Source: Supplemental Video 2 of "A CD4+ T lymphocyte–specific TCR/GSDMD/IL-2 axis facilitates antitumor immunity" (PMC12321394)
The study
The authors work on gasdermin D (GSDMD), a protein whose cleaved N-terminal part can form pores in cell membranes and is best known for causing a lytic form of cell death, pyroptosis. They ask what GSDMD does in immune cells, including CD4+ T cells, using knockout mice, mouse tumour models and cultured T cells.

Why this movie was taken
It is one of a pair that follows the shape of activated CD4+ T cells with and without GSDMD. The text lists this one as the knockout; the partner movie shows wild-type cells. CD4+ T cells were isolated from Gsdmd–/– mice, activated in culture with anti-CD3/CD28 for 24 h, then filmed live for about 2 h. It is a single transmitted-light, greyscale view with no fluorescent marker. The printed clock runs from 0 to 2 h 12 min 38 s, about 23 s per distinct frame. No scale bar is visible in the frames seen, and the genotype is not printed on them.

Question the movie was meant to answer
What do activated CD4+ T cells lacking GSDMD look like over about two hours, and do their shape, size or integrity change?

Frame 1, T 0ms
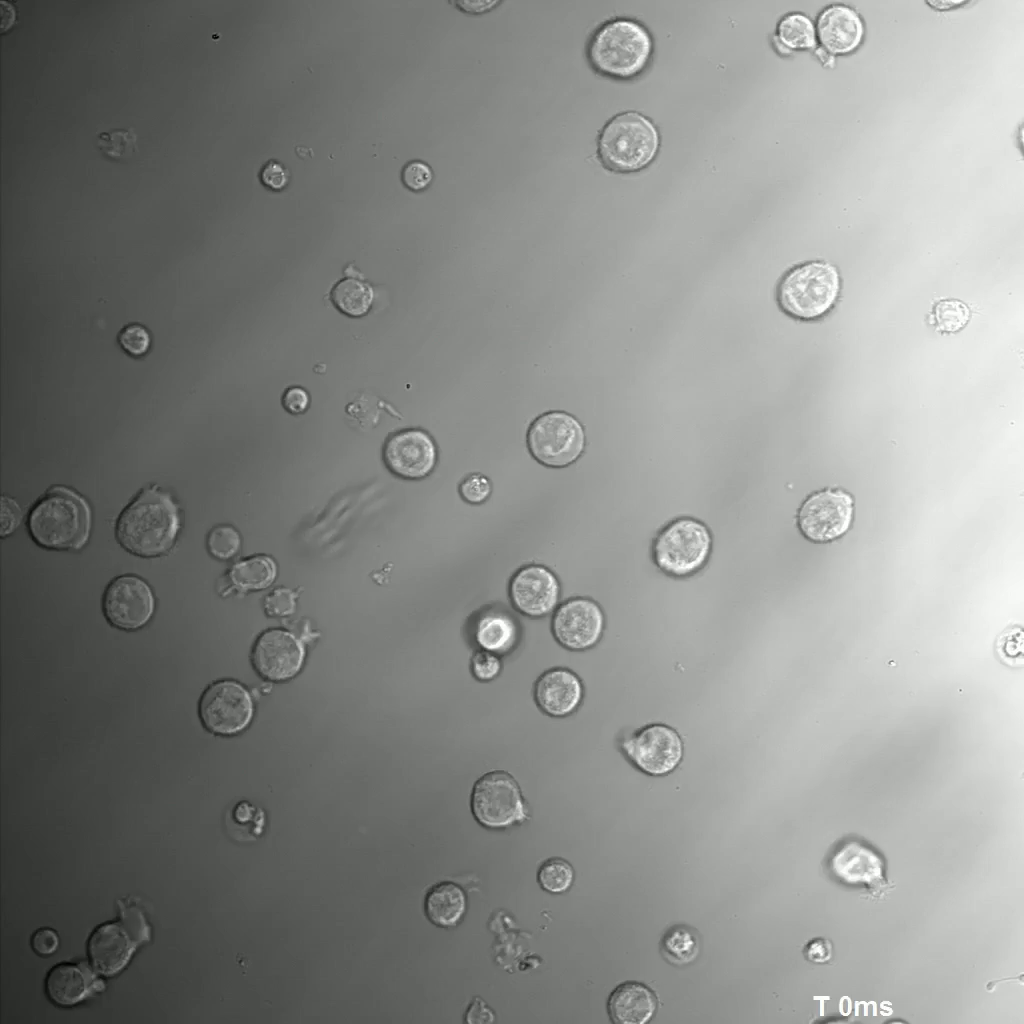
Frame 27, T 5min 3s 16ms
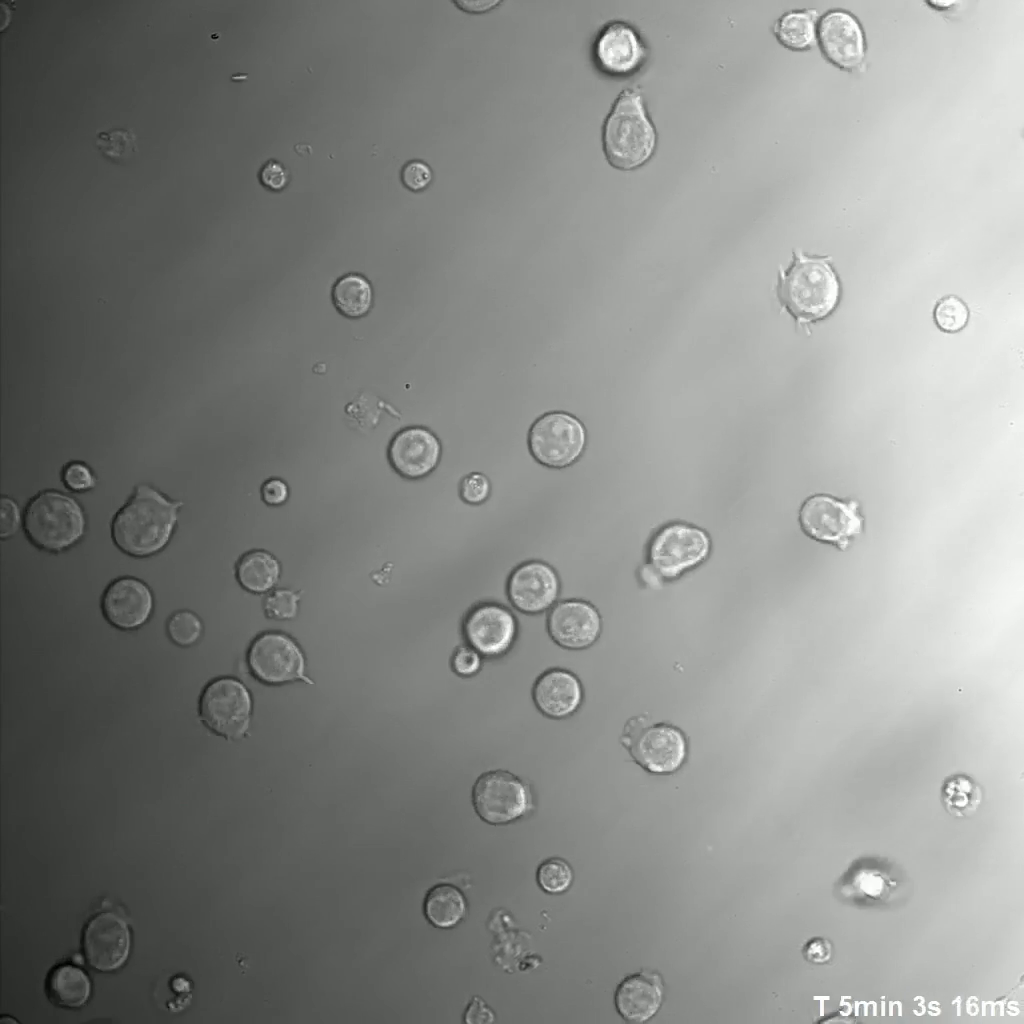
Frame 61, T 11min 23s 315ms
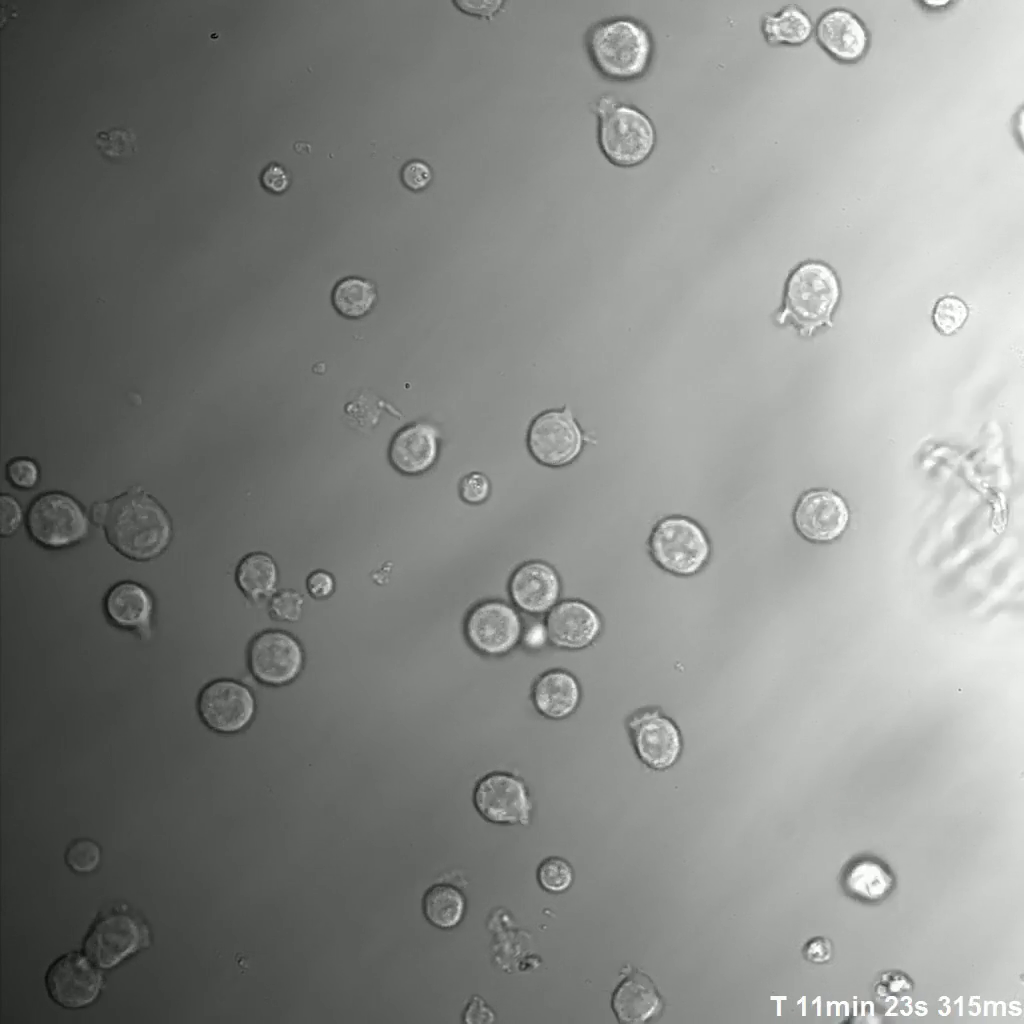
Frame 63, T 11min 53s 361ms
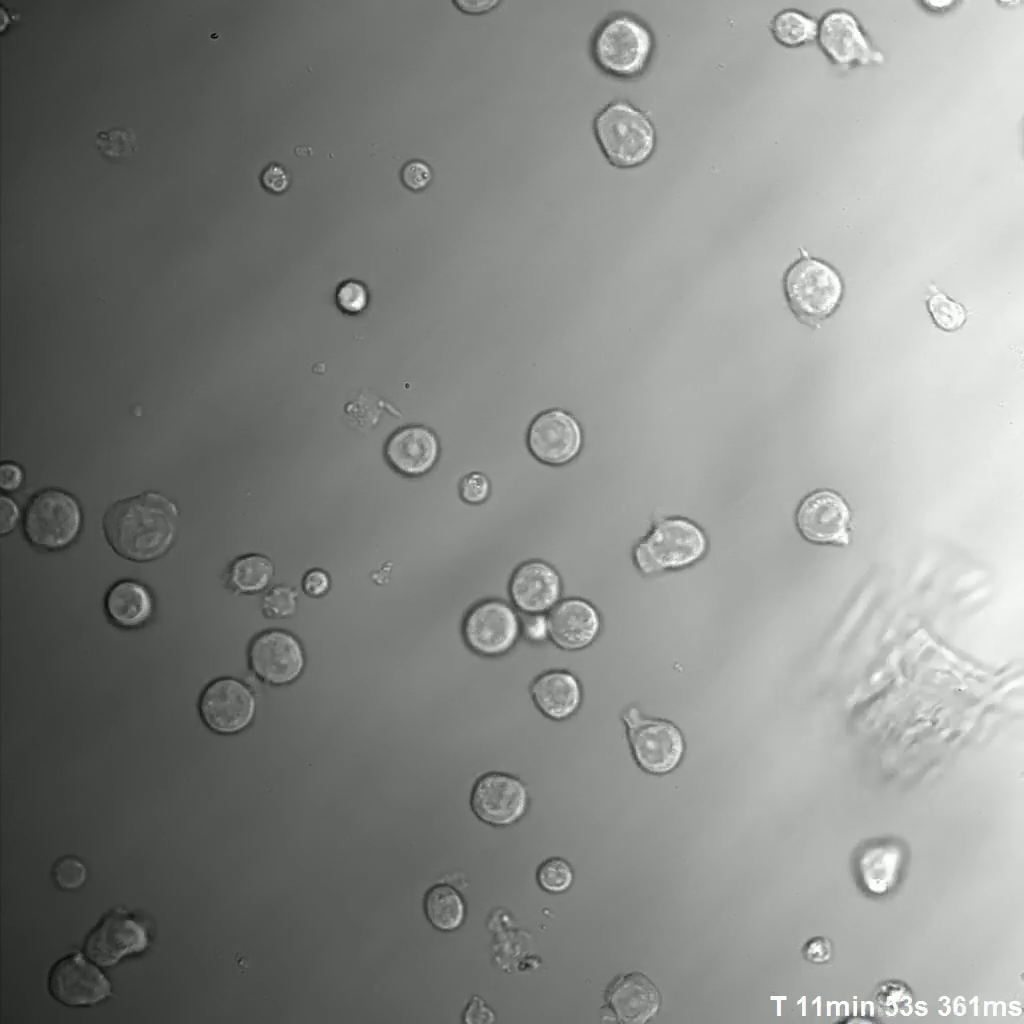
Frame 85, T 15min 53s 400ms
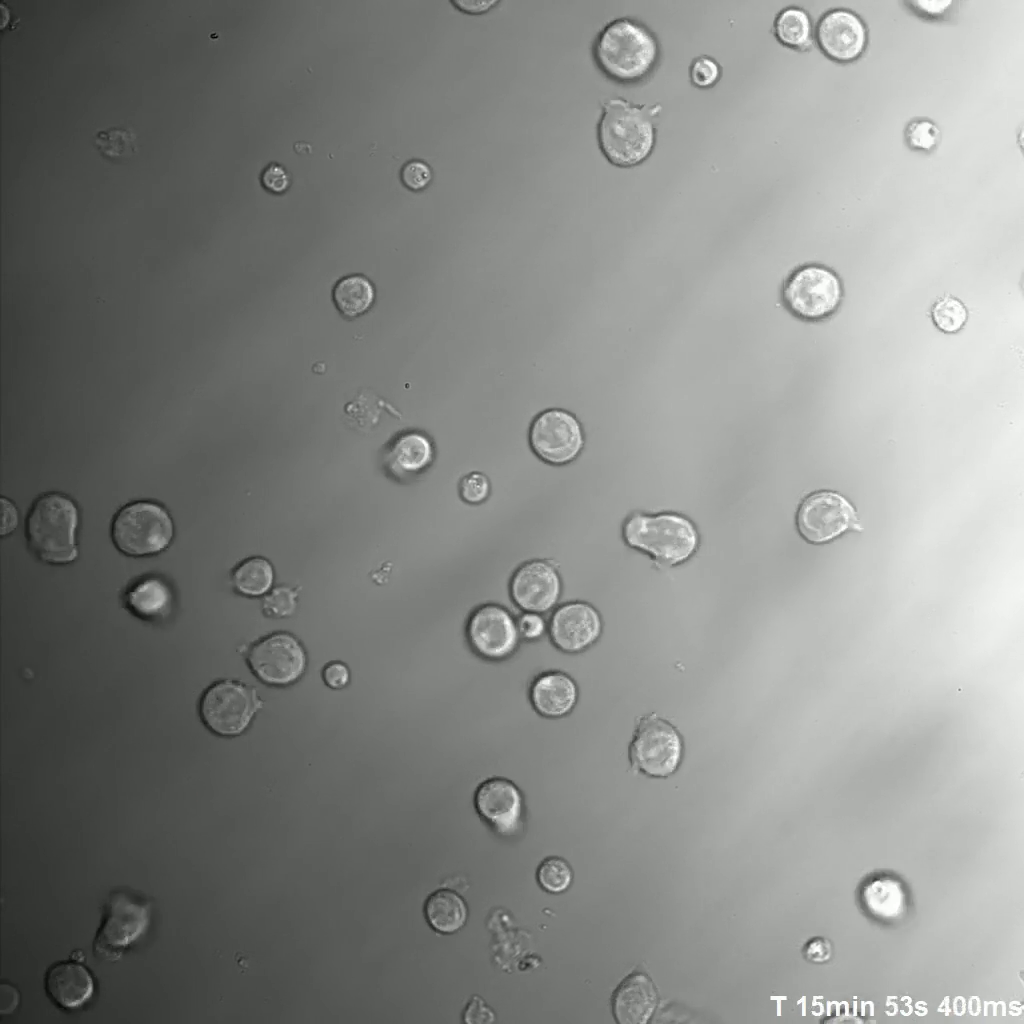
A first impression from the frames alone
One blast switches repeatedly between a flat, settled state and a lifted, one-foot state, each lasting many minutes. Seen: this cell is bright and blurred for about the first 67 min, then sharp and round. It lifts again at about 1 h 23 min, is sharp by 1 h 38 min, lifts by about 1 h 50 min, and is sharp at the end. Return to focus at about 67 min and 2 h 10 min takes a minute or less, far less than the time spent in either state. Most neighbours never do this for long. Inference: the cell may have two fairly stable mechanical states, perhaps set by adhesion area against cortical tension, so it switches instead of drifting continuously. In snapshots the lifted state could be counted as dying. The notes cover survival, but not the possibility of two-state switching.

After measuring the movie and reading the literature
A tethered T cell alternates restless and round phases
One activated T cell lacking gasdermin D went back and forth between a restless, blurred form pinned by a small foot and a quiet round form, in an opening phase of at least 67 minutes and then phases of about 8 to 24 minutes.

The decisive tests (height by z-stack, a uropod marker, a death dye, myosin or integrin block) cannot be run on this movie, so only the alternation is shown, not its cause.

What is seen: in 1 of 8 isolated blasts measured, two appearances alternate through five switches. In one the body is bright, blurred and elongated and changes direction over a small foot that stays in focus, sometimes fringed with fibres. In the other it is a sharp disc about 50 px across that hardly moves, in nearly the same place each time. Switches fall at 67.6, 82.4, 98.6 and 106.6 min, and by eye near 130 min. A second blast of the 8 was round for 75 min, raised for 47, then round. The microscope did not refocus: the small cell beside the focal blast keeps its sharpness.

What goes against a clean two-state switch: a sharpness score alone crosses its midpoint 15 times, about a tenth of frames are intermediate, one return takes four minutes, and movement in the second blast falls only about twofold. The settled cell is round, not flat, and my earlier width of 80 px was wrong.

The best reading is a polarised, tethered phase alternating with a rounded, quiet one. Height and uropod identity are inferred. Death is unlikely because the sharp form returns three times, but no dye was used. A continuous change seen through shallow focus remains a serious rival. Contact could explain the last return.

In the wild-type movie no blast scores as raised, but its focus differs, so nothing follows about GSDMD.

The paper uses the videos to show absence of swelling and rupture. Supplemental Figure 5I prints stills in which bright blurred blasts appear without comment.

The nearest paper, PMC3428288, already names 'tethers' moving round a fixed contact point and 'arrests'; PMC2276041 describes temporarily active and spherical, still CD4 cells. What remains new is timing one cell between those classes. It is a new instance of familiar behaviour, with a small practical point: a bright, blurred T cell in one still is not by itself evidence of death.

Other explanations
1. Global focus drift: about 1%. Adjacent cell sharpness does not follow the focal cell (r = -0.09).
2. Dying cell: about 3%. It regains a sharp round form three times; no dye, so leak is untested.
3. Passive bobbing in flow: about 5%. Debris drifts through, but the cell deforms and holds a foot.
4. Continuous height and shape change made to look two-phase by shallow focus: about 20%, raised after a check (15 midpoint crossings, intermediate frames). Against: 15 and 8 min steady round plateaus with low movement.
5. Contact-triggered switching: possible for the last return, when a small cell touches it. In the cropped, sampled views I saw no contact at 67, 82, 98 or 106 min, but did not test contact systematically.
6. GSDMD loss as cause: not testable with one movie per genotype and different focus.
Percentages are judgements; 4 overlaps with the best reading.

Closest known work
Nearest: PMC3428288 (passages opened). Activated human T cells on ICAM-1 were classed as 'polarized motile', 'tethers' (polarised, moving round a fixed contact point) or 'arrests'. Same: the raised phase fits 'tethers', the round one resembles 'arrests'. Differs: human cells and ICAM-1; tethers and arrests were left out of the analysis. Left as new: one cell timed moving between the two classes.
PMC2276041 (passages opened): CD4 T cells in 3-D collagen, 20-50% migrate, the rest temporarily active or spherical and non-migratory; round-to-migratory transition described. No dwell times of one tethered cell in the passages read.
PMC2808253 (passages opened): T-cell polarity controlled by microtubules and Rho/ROCK; drug and chemokine driven.
PMC4328143 (passages opened): stochastic, reversible contractility switch to polarised motion, in zebrafish cells.
PMC4802415 (search abstract only): bistable Rac1-PAK-RhoA network in breast cancer cells.

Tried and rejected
Bright-pixel fraction: saturates and is not two-peaked. Automatic tracks lost the focal cell; seeded tracks jumped in crowded groups, so brief lifts there (at least three blasts) were judged by eye from strips every 1.9 min and are not counted. Checks printed no numbers (apparently timed out); a check picked empty background and a check failed, corrected in a check, whose score does find the visibly raised blasts. The 0.8 min halo switch was rejected because the cell is already tilted on a foot at frame 1. Ashman's D of 4.6 and 3.3 is not used as proof, since the labels came from the same trace. Sharpness dips of 4.5 min (c182) and 2.3 min (c302) in two other blasts were not checked by eye. No genotype difference is claimed.

